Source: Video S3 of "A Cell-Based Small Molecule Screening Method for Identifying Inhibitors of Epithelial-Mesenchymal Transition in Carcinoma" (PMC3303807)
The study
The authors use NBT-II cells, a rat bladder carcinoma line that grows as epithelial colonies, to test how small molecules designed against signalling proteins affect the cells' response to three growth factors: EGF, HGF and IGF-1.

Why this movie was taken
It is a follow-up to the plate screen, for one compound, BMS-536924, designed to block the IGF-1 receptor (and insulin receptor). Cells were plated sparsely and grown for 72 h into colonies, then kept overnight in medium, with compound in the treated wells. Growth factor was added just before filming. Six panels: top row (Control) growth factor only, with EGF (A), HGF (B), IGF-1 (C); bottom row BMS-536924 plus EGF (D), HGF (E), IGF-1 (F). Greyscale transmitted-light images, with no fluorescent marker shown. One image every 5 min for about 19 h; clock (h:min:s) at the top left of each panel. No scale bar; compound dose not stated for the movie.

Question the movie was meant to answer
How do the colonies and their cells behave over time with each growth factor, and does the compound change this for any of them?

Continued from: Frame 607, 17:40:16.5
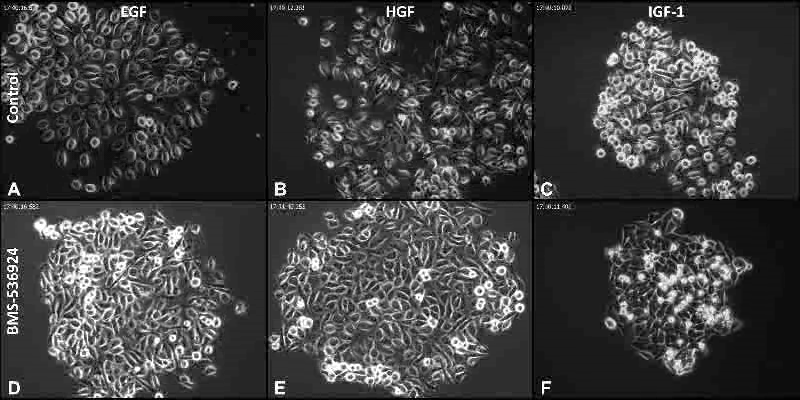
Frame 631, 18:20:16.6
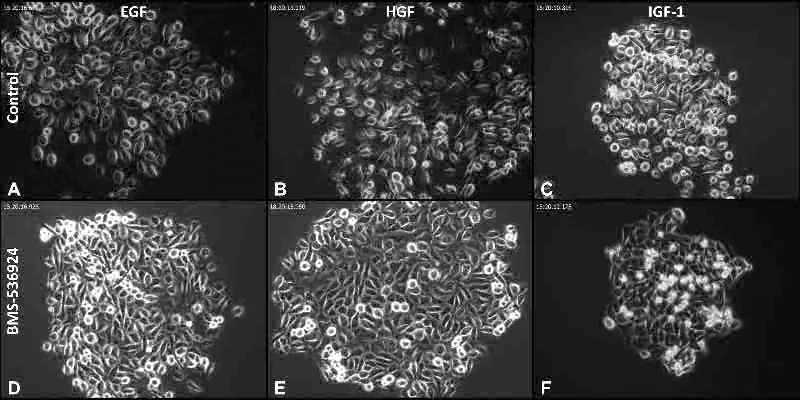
HGF control cells lose cohesion more widely than before. The dense band along one flank and the crowded lower group spread out over about 40 minutes, the upper opening persists, and another gap opens near the lower corner. Many cells now stand apart on the opposite side, so contacts are probably yielding throughout the sheet, although earlier openings closed again.

IGF-1 control cells spread the lower margin back toward the shed group, which thins into a loose tail, so departure is again partly reversed. Inner cells shorten. Cells that have shown at the opposite field corner for hours, probably from a neighbouring colony, push further into view and then draw back. EGF control cells rejoin at one flank, while the lower margin narrows into a loose projection with single cells beside it.

With compound, EGF spindles lengthen and align again. HGF cells narrow centrally, their lower row of rounded cells breaks up, and scattered interior cells round up, perhaps entering mitosis. The treated IGF-1 colony keeps its outline, its rounded cells barely shifting; blockade and toxicity remain unresolved.

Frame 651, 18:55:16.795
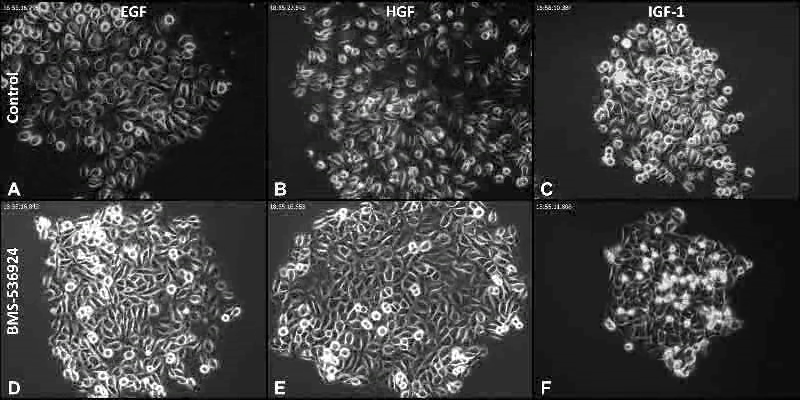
After almost 19 h, growth-factor signalling keeps the control cells loosening and regrouping. EGF control cells pull most stragglers back into a rounder body over about 25 minutes, then others follow the lower projection into a loose group. HGF control cells even out their spacing below, but the upper opening persists, so that contact loss has lasted longer than most. Open space now makes up nearly a fifth of the area their colony covers, against about 1% at the start, the nearest any of the six comes to dispersal. It runs off the field, so cells that have left cannot be followed. IGF-1 control cells draw the loose tail back against the lower flank, while inner cells align in curves and then shorten.

With compound, EGF spindles shorten, and the outlying flank cell is met by a neighbour. HGF cells broaden into polygons as rounded cells, some paired, collect centrally; a few may be dividing.

The treated IGF-1 colony holds its shape, though one cell at its lower rim rounds up and stays so. Continued motility with EGF or HGF favours IGF-1 receptor blockade over general paralysis, but the persistent rounded cells leave toxicity possible where neither factor was supplied.

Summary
NBT-II colonies begin as cohesive epithelial islands, though the IGF-1 control is already a packed cluster of rounded and spindle cells. EGF, HGF and IGF-1 signal through separate receptors, but probably converge on pathways that raise traction and weaken junctions. By about 2.5 h, both EGF and HGF colonies were reshaping, with or without compound. EGF control cells separated first, with groups standing clear by about 7 h and a loose, broad array by 10–14 h. HGF control cells streamed collectively, opening and refilling gaps, then lost contact most widely, with nearly a fifth of the area the colony covered open by 19 h. IGF-1 control cells rearranged vigorously within a compact colony. Single cells escaped by about 9.5 h and groups from about 12.5 h, many of them returning. Contacts thus broke and re-formed repeatedly, although cells leaving the field could not be followed.

With BMS-536924, EGF and HGF colonies kept moving and about doubled the area they covered. The IGF-1 colony enlarged by only about a quarter and kept its cell arrangement for 19 h. Its bright, rounded cells roughly doubled within 7 h and then levelled off. Some came from division; others stayed round for hours or looked as if they were dying.

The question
The movie answers this partly. EGF loosens and scatters cells, HGF drives collective streaming with later separation, and IGF-1 drives rearrangement with local, often reversible escape. The compound's strongest effect is on IGF-1: compare the two IGF-1 colonies at 10:25, 13:55, 16:40 and 18:55. Over an hour the treated IGF-1 colony's image stays about 0.8 correlated with itself, against 0.44 in its control and 0.2–0.3 in the treated EGF and HGF colonies. Inhibition of movement is therefore selective.

The mechanism is not settled. Each condition shows one colony, starting shapes differ, and no untreated or compound-only colony is shown. Receptor blockade fits best, but toxicity may contribute to the stillness.

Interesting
First, departing control cells often rejoin, especially with IGF-1. Junctional adhesion may remain competent during scattering. I am confident of reattachment at colony level, less so of individual identities. Tracking sparsely labelled cells with fluorescent E-cadherin would test it.

Second, the treated IGF-1 colony is still but not arrested: cells divide in the first hours and probably again near 17 h, while one flank cell balloons and breaks up. Rounded cells also collect in companion recordings where gefitinib stills an EGF colony or a Met inhibitor an HGF colony, so they may partly reflect division in a sheet that cannot spread. Confidence is moderate for division, low for death. Caspase and phospho-histone H3 reporters, compound-only wells and EGF or HGF add-back would separate these.

Third, the treated HGF colony stays more continuous than this HGF control, and by eye than the HGF controls of the companion recordings. Basal IGF-1 or insulin receptor signalling may assist junction loss, or the compound may act off-target. For EGF the difference is doubtful, because other EGF control colonies range from scattered to packed. Confidence is low. Replicate dose series, receptor knockdown and junction staining would distinguish these.

